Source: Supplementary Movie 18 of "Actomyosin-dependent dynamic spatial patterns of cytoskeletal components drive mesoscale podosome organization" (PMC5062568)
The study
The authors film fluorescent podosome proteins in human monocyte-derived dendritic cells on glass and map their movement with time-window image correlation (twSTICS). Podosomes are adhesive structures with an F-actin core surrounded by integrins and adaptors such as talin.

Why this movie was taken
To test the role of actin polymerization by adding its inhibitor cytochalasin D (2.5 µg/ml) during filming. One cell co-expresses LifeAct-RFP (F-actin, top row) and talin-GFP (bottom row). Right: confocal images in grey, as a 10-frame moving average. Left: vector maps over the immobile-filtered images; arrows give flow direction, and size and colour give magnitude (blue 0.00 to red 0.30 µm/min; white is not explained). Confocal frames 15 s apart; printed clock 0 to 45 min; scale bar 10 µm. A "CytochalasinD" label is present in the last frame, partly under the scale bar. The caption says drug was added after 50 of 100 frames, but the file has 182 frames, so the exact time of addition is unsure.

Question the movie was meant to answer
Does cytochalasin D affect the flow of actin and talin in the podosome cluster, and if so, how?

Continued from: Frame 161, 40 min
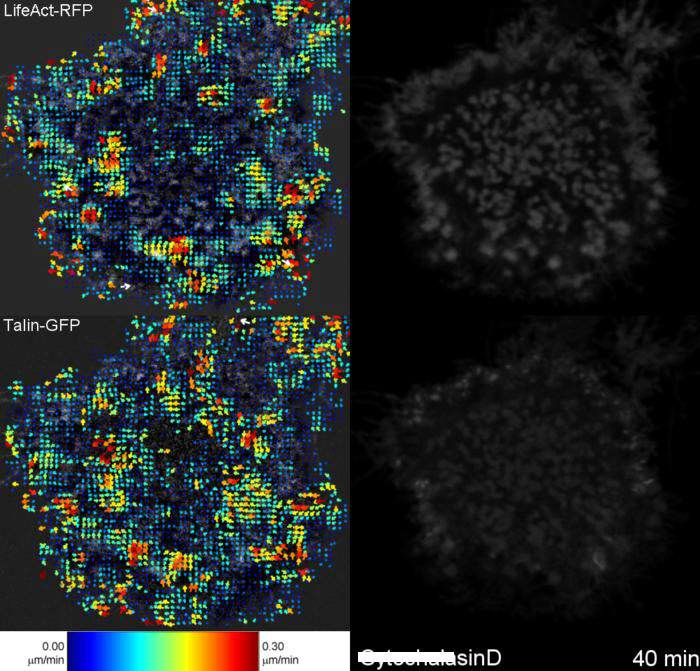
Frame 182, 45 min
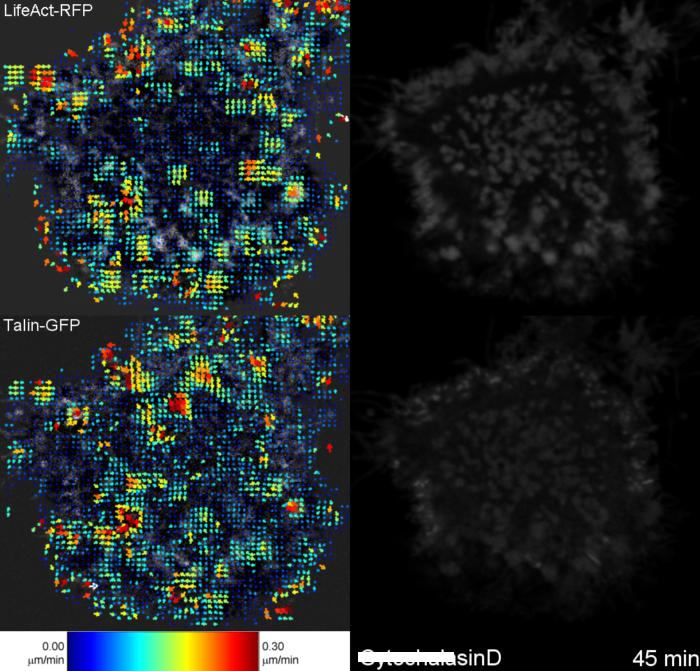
The podosome cluster ends the movie still adherent but coarsened, with central core actin mostly slow. Its outer parts draw inward a little faster than before, at up to about 0.05 µm/min, and about a fifth of the distinct cores disappear or merge in these last minutes. The remainder join into curved chains, including a ring-like group on one flank, with talin following the same shapes, while lamellar clumps line up nearer the cluster. Residual contraction is probably still gathering filaments that barbed-end growth cannot replace.

Actin and talin share a brief burst at the cluster's lamellar border near 41 min, which fades within a minute or two. A transient bright body sits there in both filtered images, while in the confocal actin image an existing clump blurs, so it may be a shifting aggregate or passing material.

Talin's fast patches thin out by 45 min, and vectors fill its centre again, mostly slow. Marginal talin spots and a nearly stable outline suggest surviving adhesion.

Overall, cytochalasin D weakens core-region actin flow and leaves patchy, episodic movement, which fits the cluster's steadier flow depending on polymerization. Talin flow also falls, mainly outside the already slow centre, and talin changes place: it now lies on the cores instead of around them.

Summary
The dendritic cell holds the glass with podosomes, each an F-actin core surrounded by talin. In other work, actin assembly drives core protrusion, while myosin IIA crosslinks filaments between podosomes [PMC6858452]. From 0 to about 22 min the cluster stays adherent but rearranges continually. Actin among the cores moves in patchy, variably directed bursts, while talin stays slower at the centre. At the lamella and cortex both proteins often flow fast together, in pulses that peak near 14 min and then decline. When cytochalasin D is marked at 22 min, fast flow drops sharply in both, though cores remain. By 28 min the lamella breaks into clumps, cores dim, elongate and join, and talin turns from a meshwork with a hole at each core into blobs lying on the cores. Brief surges near 27, 31 to 32 and, most strongly, 36 to 37 min probably reflect filaments being dragged together rather than new assembly. By 45 min the cluster has crept inward and is coarse but still attached.

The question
Yes for actin, with limits. Fast arrows cover about 15 to 20% of the cluster for most of the baseline, almost none in the first 3 min of the drug recording, and about 2% on average afterwards. This fits polymerization driving much of the flow, and the same group later reported that cytochalasin D significantly reduces actin flow in dendritic cells [PMC10202956]. An untreated cell in a companion movie keeps its flow for 21 min, and latrunculin A in another causes a similar fall. Talin flow also falls, from about 5% of the cluster to 1%, then partly returns to about 3%; its fast marginal flow had already halved between 14 and 22 min, so not all of that loss is the drug's. The file is probably two 100-frame recordings joined at 22 min, with an unknown pause, so onset speed is unknown. This is one cell without a vehicle control.

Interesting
1. Cores persist for over 20 min in the drug while merging into chains and a ring-like group, and the cluster's outer parts creep inward. Residual myosin tension may gather stable filaments. The merging is clear, the cause a guess: in a companion movie, podosomes of a blebbistatin-treated cell are themselves clumped, so lost spacing between cores could suffice. Adding blebbistatin with cytochalasin D, and measuring the inward creep, would separate the two.

2. Before the drug, fast actin and talin patches coincide well at the cell margin but only weakly in the cluster; in the drug, the match within the cluster becomes much stronger. Integrin binding to glass may normally hold podosome talin still, until talin moves with the aggregates. I am fairly sure of the pattern, less of the cause. Talin mutants lacking integrin or actin binding would test it.

3. Talin's pattern inverts within minutes of the first drug frames: it fades by about a third between podosomes but hardly on the cores, and later joins up as they do. Rings may collapse onto cores, or only core-bound talin may remain. Bleaching would not be so selective, and fixed signal crosstalk is unlikely because the brighter cores before the drug were dark in talin; a focus shift at the join could contribute to the first step only. Singly labelled cells and super-resolution imaging of talin, vinculin and integrin after treatment would tell.

